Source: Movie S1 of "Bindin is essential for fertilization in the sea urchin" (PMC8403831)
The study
The authors inject Cas9 mRNA and guide RNAs against the bindin gene into freshly fertilized eggs of the sea urchin Hemicentrotus pulcherrimus, raise the animals to sexual maturity, and test their sperm on wild-type eggs, alongside wild-type sperm.

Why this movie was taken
It is one of four movies (S1–S4) cited where the authors compare what sperm do when mixed with eggs. The file has no descriptive caption and no labels, so the sperm genotype is not stated; it is probably the wild-type sperm control, but this is unsure. It is a single-panel colour light-microscope view with no fluorescent marker. The large round dark cells are eggs and the many tiny specks around them are probably sperm. The paper uses formation of the fertilization envelope around an egg as its sign of fertilization. There are 302 frames; the frame interval, time since sperm were added and scale are not given.

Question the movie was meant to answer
How do the sperm behave around the eggs, and do the eggs show signs of fertilization or not?

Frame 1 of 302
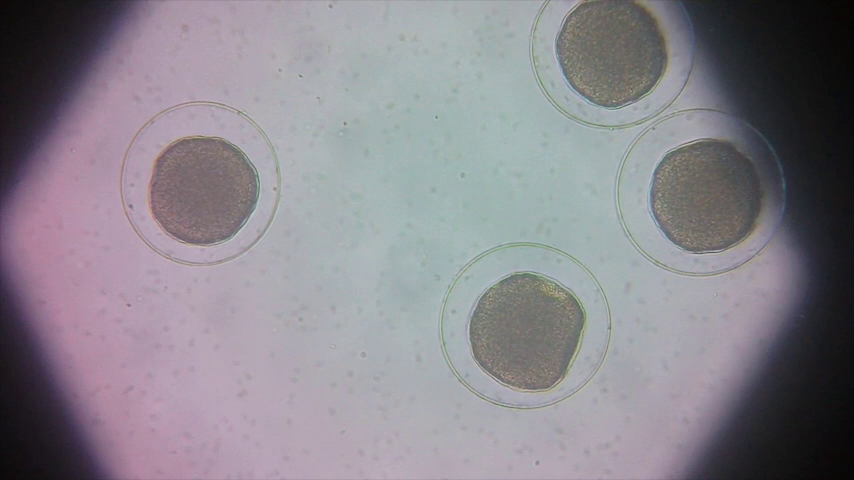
All four eggs have already been activated when the movie opens: each uncleaved egg sits inside a thin, fully raised fertilization envelope, across a wide clear perivitelline space. In sea urchins generally, egg jelly triggers the sperm's acrosome reaction, which exposes bindin on the acrosomal process. Bindin then attaches the sperm to receptors on the egg's vitelline layer, in a species-selective way, and the membranes fuse. Fusion sets off a calcium wave, and cortical granules beneath the egg membrane empty their contents. Their proteases cut the vitelline layer's attachments and remove sperm receptors, osmotically active material draws in water to lift the layer, and crosslinking enzymes harden it into a lasting block to extra sperm.

The experiment asks whether sperm without bindin can still achieve this. These envelopes imply that sperm attached and fused before filming, which fits the wild-type control, although the genotype is unlabelled and an envelope alone cannot exclude artificial activation. The thin refractile rim around the egg surface is probably the hyaline layer, also made from cortical granule contents. The specks, probably sperm, are scattered through the water rather than crowding the envelopes, as expected once binding sites are lost; one still frame cannot show whether they swim.

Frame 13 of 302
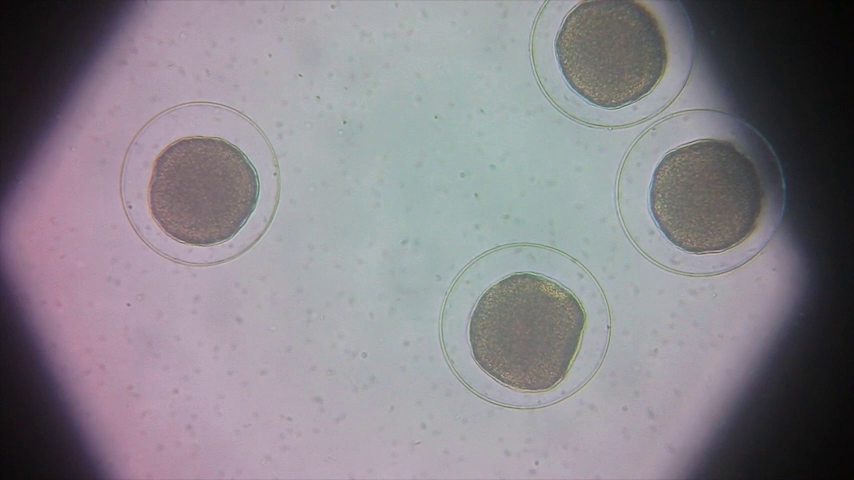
The sperm are swimming in circles while the fertilized eggs hold steady. Many of the faint specks can be followed from frame to frame along curved paths, in steps of about a twentieth of an egg diameter and almost all turning the same way, so flow cannot be moving them. The arcs fit circles about a third of an egg across. Sea urchin sperm are known to swim in circles because their flagellum beats asymmetrically (PMC3628882), so the paths identify most of these specks as motile sperm even though their tails are not resolved. A few specks stay fixed in the open water and are probably immotile sperm or debris.

The circling sperm do not build up on any envelope. One dark particle stays on the envelope of the flat-sided egg throughout, perhaps a trapped sperm, but its identity is unclear. This fits an envelope that no longer offers bindin a usable receptor, so motile sperm meet it without being held. Most specks seen over the perivitelline space are probably above or below the envelope rather than inside it. The envelopes neither widen nor collapse, consistent with finished elevation, and no egg begins to cleave.

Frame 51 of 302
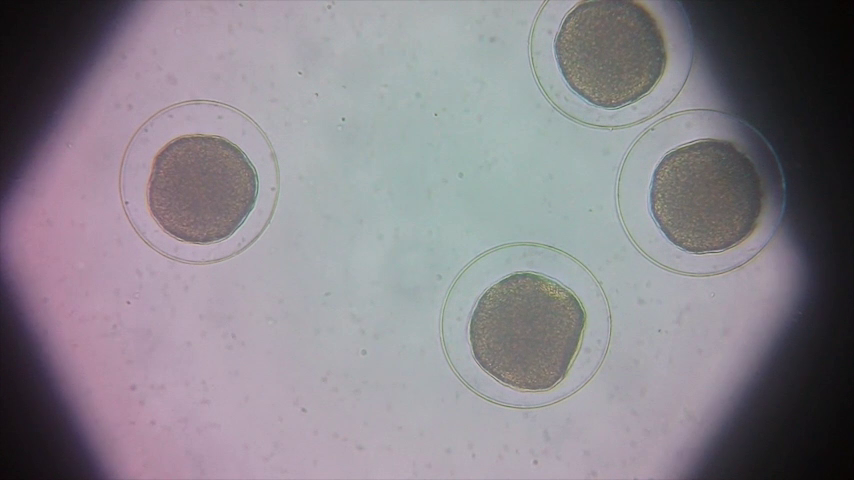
The flat-sided egg's envelope loses the dark particle it had been carrying. The particle keeps its place until about frame 33, then slides along the outline for roughly a seventh of an egg diameter in about eight frames, and is no longer distinct by frame 45. It could be a sperm that had lodged there and pulled free, or debris knocked loose by a passing sperm; either way the coat did not hold it firmly.

On the isolated egg, a second dark speck over the perivitelline space, on the side facing open water, travels slowly round a small closed loop that touches the inside of the envelope's outline and returns. It moves at a fraction of the free sperm's speed and in the opposite sense, so it is probably a sperm confined against the curved envelope, although its depth is unresolved. Another dark speck, just inside the opposite side of the outline, simply keeps its place.

Free sperm continue to circle without collecting on any egg. Their apparent number rises and falls every few frames, which compression explains, so it is not a count. The envelopes keep their size, the eggs remain uncleaved, and the flat side of one egg persists without a furrow.

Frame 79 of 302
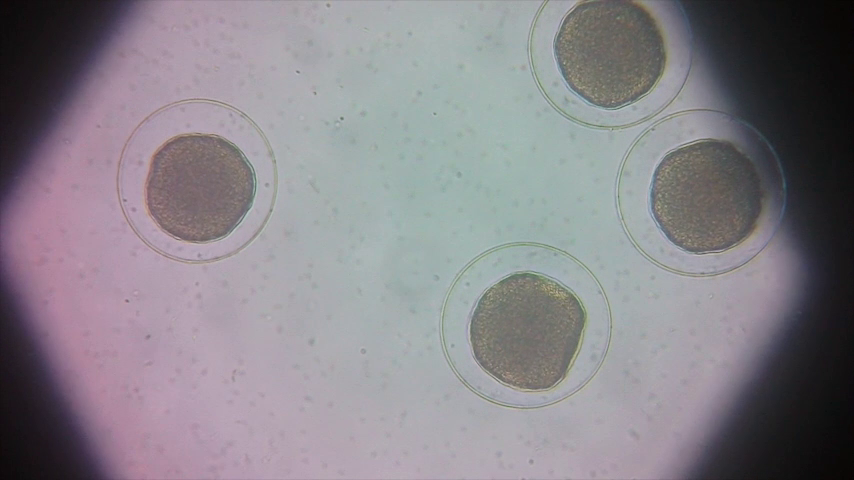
The eggs remain in their post-activation state, and sperm still circle around them without accumulating. On the isolated egg's open-water side, the slowly looping speck completes about one more circuit over the perivitelline space, staying inside the envelope's outline. Its repeated return to the same place is unlike the free sperm, which pass on, and suggests a sperm confined at or beneath the envelope.

The isolated egg and its envelope shift together by about two hundredths of an egg diameter, while the other three barely move. The envelope keeps its diameter, so this is passive displacement rather than further elevation, probably from a weak local current. The dark speck just inside the opposite side of the outline travels along, which fits a sperm or particle held by the envelope. This is weak evidence, because several long-lasting specks in nearby water drift about as far; those are probably immotile sperm or loose debris carried by fluid.

No egg shows a cleavage furrow, and the flat-sided egg keeps its shape.

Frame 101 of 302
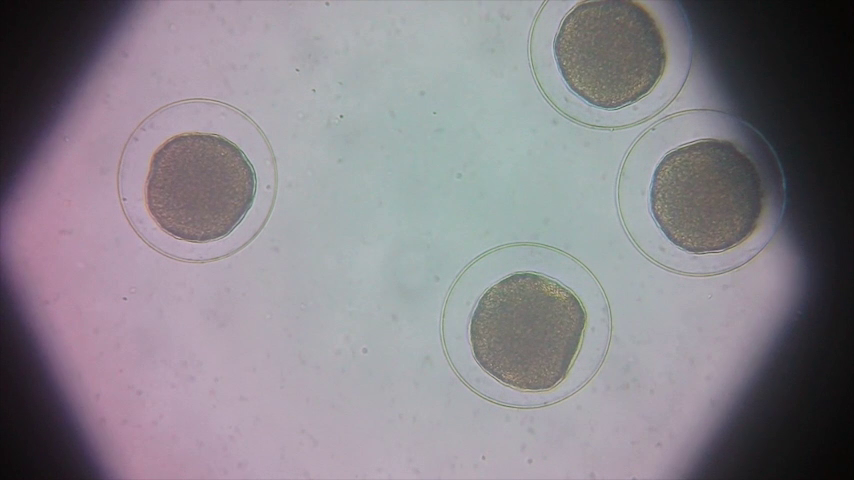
The fertilized eggs stay in the same uncleaved state, with no visible change in envelope width or outline, and the circling sperm still do not gather on any of them. Faint specks thin out and return across the whole field at once every few frames. Swimming or binding would not remove and restore so many cells together, so this is compression, and apparent disappearance says nothing about sperm being captured. It does not undermine the evidence for swimming: between the fades, single specks still follow smooth arcs that nearly all turn the same way.

On the isolated egg's open-water side, the slow speck goes on looping over the perivitelline space at the same unhurried pace and does not cross the outline. The dark speck just inside the opposite side of the outline persists through the fades. It remains compatible with a sperm or particle held at the envelope, but a few specks in open water persist equally well, so persistence alone does not show attachment.

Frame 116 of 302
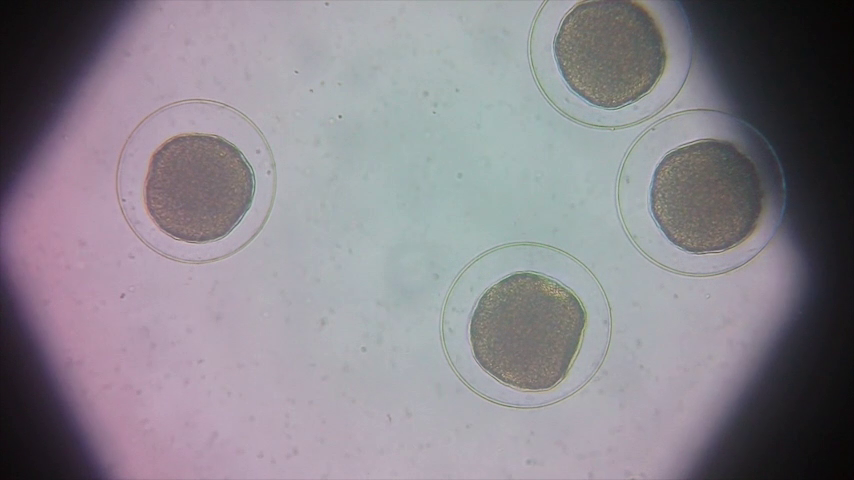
The system shows no new fertilization response over this interval: all four eggs stay uncleaved inside envelopes of unchanged width, and sperm still do not collect on them. The flat-sided egg keeps its shape, with no furrow.

The isolated egg and its envelope creep very slightly together, now mostly sideways, with no further progress along part of their earlier course. The meandering path supports passive carriage by fluid. The egg stays almost centred as it moves, probably because the perivitelline contents and hardened envelope move as one unit.

Beside this egg, the slow speck on the open-water side moves through about half of another loop, rounding the side nearest the egg and heading out toward the envelope again. Seen over only a few frames it looks almost stationary, but the path is curved and regular. It could be a sperm trapped under the envelope or one circling on its outer face; one focal plane cannot tell. None of this shows sperm crossing the envelope.

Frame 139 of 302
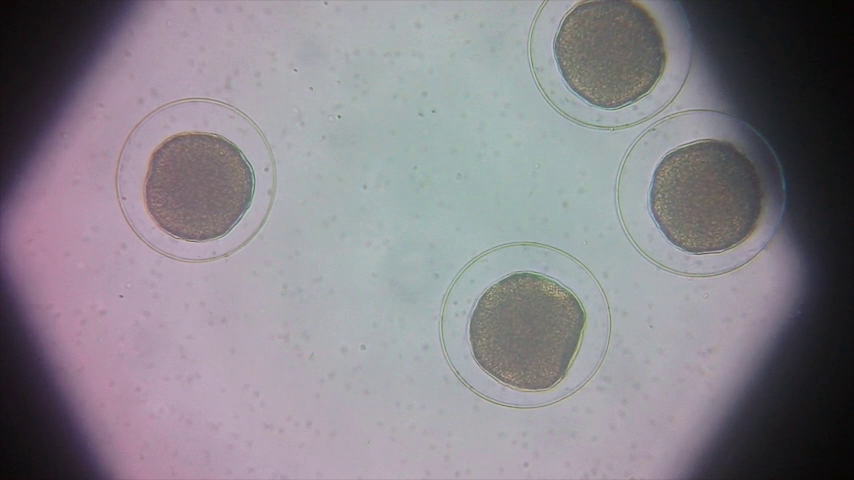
The four eggs show no new fertilization response, and sperm still do not gather on them. Their envelopes keep the same width and outline, no egg forms a cleavage furrow, and the flat-sided egg keeps its facet.

On the isolated egg's open-water side, one speck nears the envelope's outline early in the interval and later lies further in over the perivitelline space. These are successive points on one path: the slow speck rounds its loop and stays on the inner side of the outline. It is therefore not a series of free sperm arriving and leaving. Free sperm do pass the envelope as well, and they move on within a few frames, as expected once bindin's binding sites have been lost.

By contrast, the dark speck just inside the opposite side of the outline keeps its position relative to the envelope as the egg creeps slightly further. That modestly strengthens the idea that it is held there, though its identity remains unknown.

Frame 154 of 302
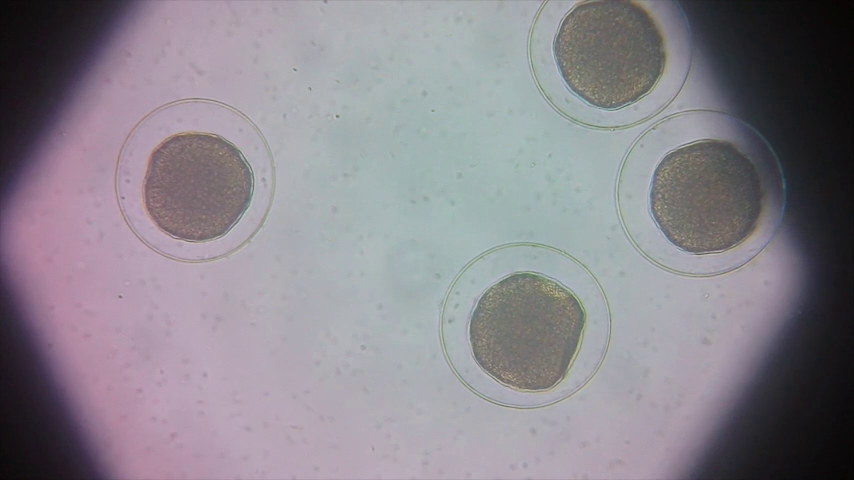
The fertilized eggs show no new response over this interval. All four stay uncleaved, their envelopes keep the same width, and sperm do not collect on any of them. The flat-sided egg keeps its facet without a furrow, so it still gives no sign of starting division.

The isolated egg and its envelope creep slightly sideways as one unit, and slow fluid drift remains the likely cause. The dark speck just inside the envelope's outline keeps its place.

The slow speck on this egg's open-water side continues its loops, so at least one of the specks that linger over the perivitelline space is moving under its own power rather than resting there. Fainter, steadier specks nearby may be immotile sperm or particles on the envelope's curved surface. Depth is unresolved for all of them, and none is seen crossing the envelope, so they do not show that the block to extra sperm has failed.

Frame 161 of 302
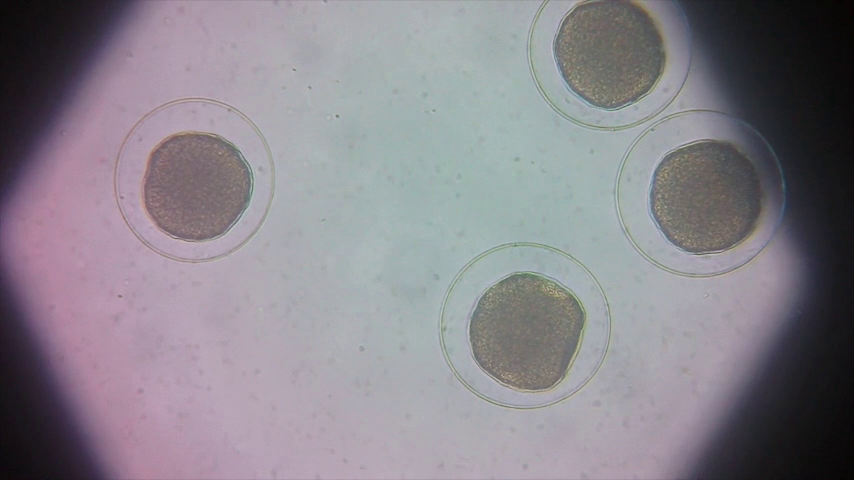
The fertilized eggs show no new response, and the free sperm continue to circle around them without being captured. In the water between the flat-sided egg and its neighbour, the faint specks take up a different arrangement in almost every frame, while one refractile particle keeps its place relative to both envelopes. Such different behaviour side by side fits swimming sperm near a settled particle rather than bulk flow. One dark speck appears at the neighbour's envelope for a single frame and is then gone, so it gives no sign of lasting attachment, as expected of a coat stripped of bindin's binding sites.

The isolated egg creeps on very slightly with its envelope, and the dark speck just inside the outline goes with it. The slow speck on its open-water side is partway round another loop. All envelopes keep their width, the flat-sided egg's facet is unchanged, and no egg forms a furrow.

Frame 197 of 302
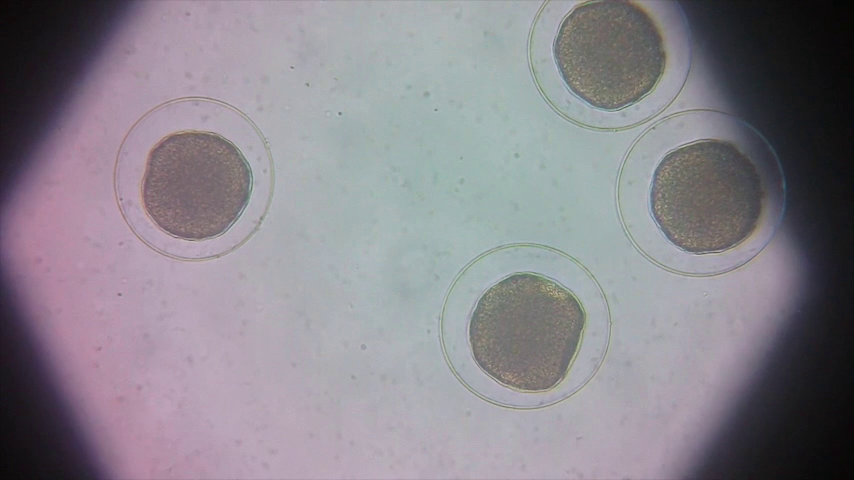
The fertilized eggs remain in their post-activation state: all four stay uncleaved and their envelopes neither widen nor collapse. Free sperm keep circling in the open water and still fail to crowd around any egg. Where they reach the isolated egg's envelope, most are seen on its outline for only a few frames.

On that egg's open-water side, the dark speck seen at different positions over the perivitelline space is the slow one, still looping, with the centre of its loop now shifting gradually along the space. From about frame 192 a small refractile bump sits on the outline further along, and at frames 196 and 197 specks lie at a second place on it. They may be sperm or particles touching the envelope or lying above or below it, and they show no penetration.

The dark speck long held just inside the opposite side of the outline keeps its place as the egg and envelope creep slightly further together. Nearby persistent specks share much of this drift but not exactly the same path, so small local currents probably act on them differently. The flat-sided egg keeps its facet without a furrow.

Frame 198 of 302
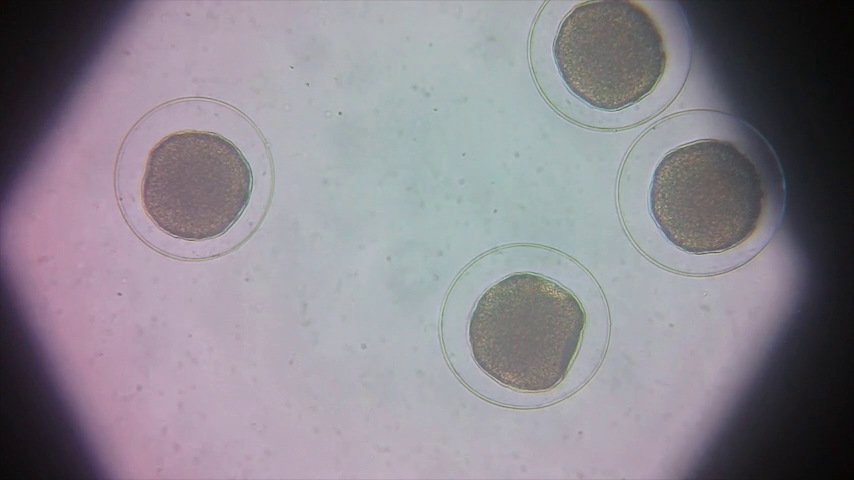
The eggs show no new response across this single frame step: all four stay uncleaved, with envelopes of unchanged width, and the flat-sided egg keeps its facet.

On the isolated egg's open-water side, the refractile bump stays on the envelope's outline, though fainter. At the second place the outline is smooth again, so the specks there were probably sperm passing along or across the coat without being captured, as expected once bindin's binding sites are gone. The whole field brightens by about 2% in this step, which weakens faint specks everywhere, so the change is weak evidence of a sperm leaving.

The more distinct specks in open water stay in place, as does the dark speck just inside the opposite side of the envelope's outline, so bulk flow does not explain the rearrangement of the faint ones. The slow speck over the perivitelline space continues along its loop.

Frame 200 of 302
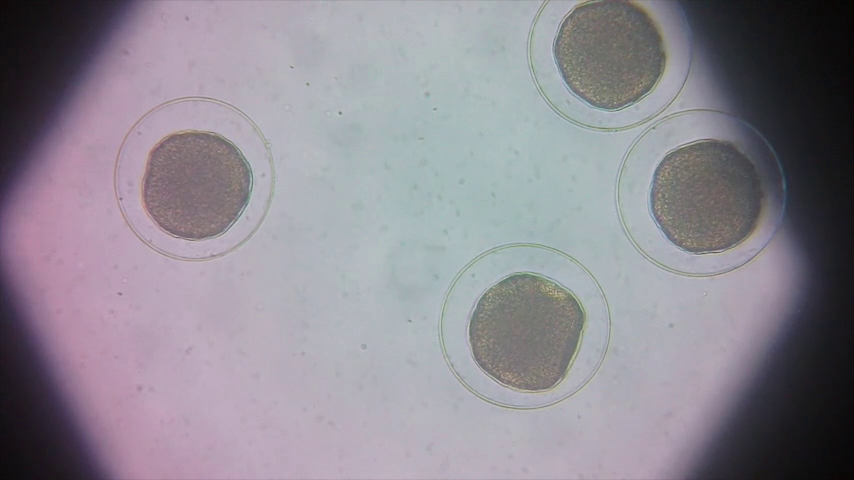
The fertilized eggs show no new response over these two frames: none cleaves, no envelope widens or collapses, and the flat-sided egg keeps its facet.

On the isolated egg's open-water side, the small refractile bump stays on the envelope's outline in the same place. It could be a sperm lodged against the outer coat, a particle, or a local irregularity of the envelope. Two frames cannot show bindin-mediated attachment, and no gathering of sperm follows around it.

The dark speck over the nearby perivitelline space is the slow one, still following its loop at unresolved depth. In open water, faint specks, probably sperm, become numerous and then fade together while the sharper ones hold still and the field brightens slightly. That is an image effect, not capture or departure, so it says little about swimming.

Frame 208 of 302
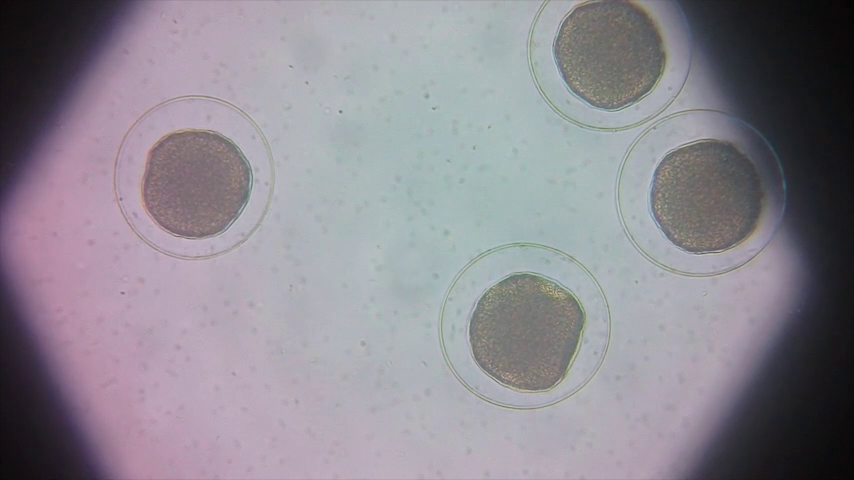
The fertilized eggs show no new response: all four stay uncleaved inside envelopes of unchanged width, the flat-sided egg keeps its facet, and sperm still do not gather on any coat.

On the isolated egg's open-water side, the small bump at the envelope's outline persists for several frames, then weakens, and the outline is smooth in the last two. This makes a permanent irregularity of the envelope less likely; a sperm or particle that touched the coat and came free would fit, as expected where bindin finds no usable receptor. However, faint specks become more numerous across the water as it fades, and it has faded and returned once before, so a compression refresh could also hide it.

The dark speck on the opposite side keeps its place just inside the outline as the egg and envelope creep slightly further together. The newly visible specks, probably sperm, also overlie the perivitelline spaces, but their depth is unresolved and none is seen crossing an envelope.

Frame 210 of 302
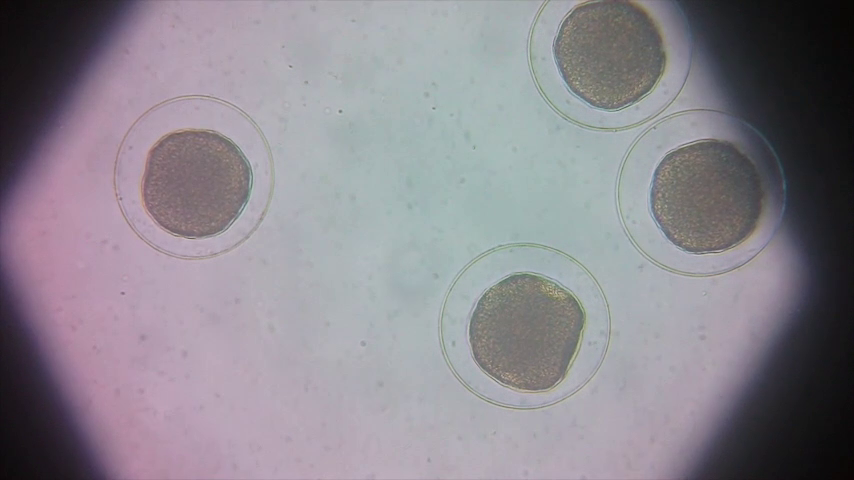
The fertilized eggs show no new response over these two frames. All four stay uncleaved, their envelopes keep the same width, and the flat-sided egg keeps its facet. Faint specks, probably sperm, thin out across the whole water and over the perivitelline spaces, with no matching build-up on any envelope. This repeats the earlier field-wide fading, so compression explains it better than capture or departure.

One sharper dark speck in the open water between the isolated and uppermost eggs is also lost, while a similar one nearby stays put. It could be a sperm swimming away or out of focus, but one disappearance cannot establish that.

No clear bump returns on the isolated egg's open-water side, which slightly favours a sperm or particle having left the coat. The dark speck just inside the opposite outline stays in place through the fading, so it remains the best candidate for something held by the envelope.

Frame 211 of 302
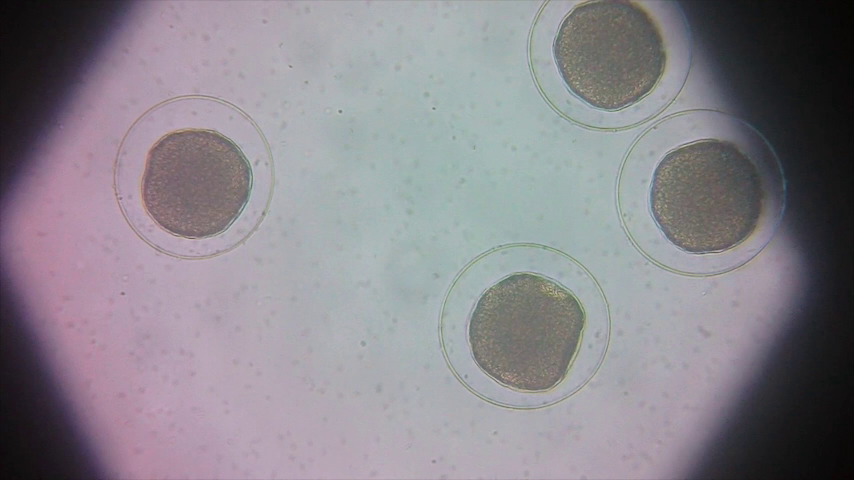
The fertilized eggs show no new response in this single step: all four stay uncleaved, their envelopes keep the same width, and the flat-sided egg keeps its facet. Faint specks, probably sperm, reappear together throughout the water and over the perivitelline spaces. So many cells are unlikely to swim back into focus at once, so this supports the view that the preceding thinning came from compression, not from capture or departure.

Beyond the flat-sided egg, a faint pair of specks now reads as one elongated mark in the same place, while the refractile particle nearby holds still. The mark could be two neighbouring sperm or one out-of-focus cell, so its new shape is not evidence of movement.

A few tiny irregularities appear on the neighbouring egg's envelope as the image sharpens. They could be sperm touching the coat, but one frame cannot show bindin-mediated attachment. The isolated egg's long-held dark speck stays in place.

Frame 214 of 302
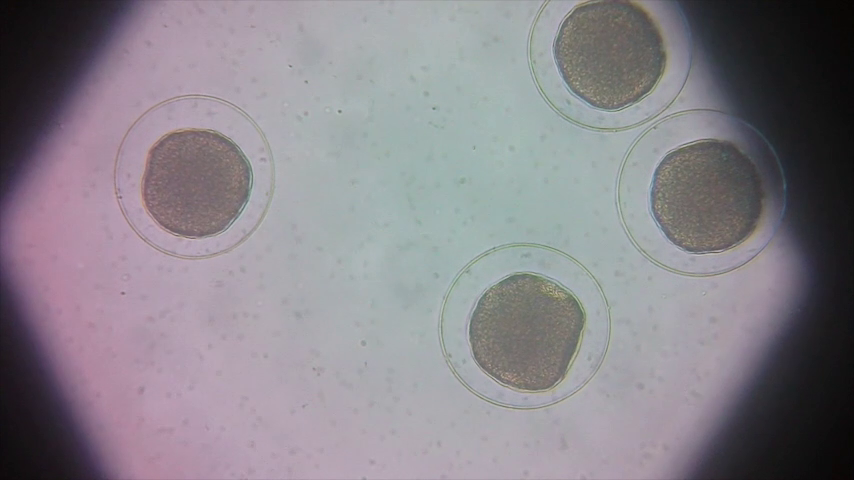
The fertilized eggs show no new response: all four stay uncleaved, their envelopes keep their width, and the flat-sided egg keeps its facet.

Between this egg and its neighbour, one sharply focused dark speck appears in open water for a single frame and is gone in the next, while the refractile particle nearby holds still. This fits a sperm swimming briefly through the focal plane better than bulk flow. As it vanishes, a small bump appears on the flat-sided egg's envelope, on the side facing that gap, and remains in the last frame. The bump could be a sperm touching the coat, perhaps the same cell, but no path joins the two and the frame interval is unknown.

Two frames cannot separate brief contact from bindin-mediated attachment, and no other sperm gather there. The isolated egg's long-held dark speck stays in place. Faint specks elsewhere thin and return as before.

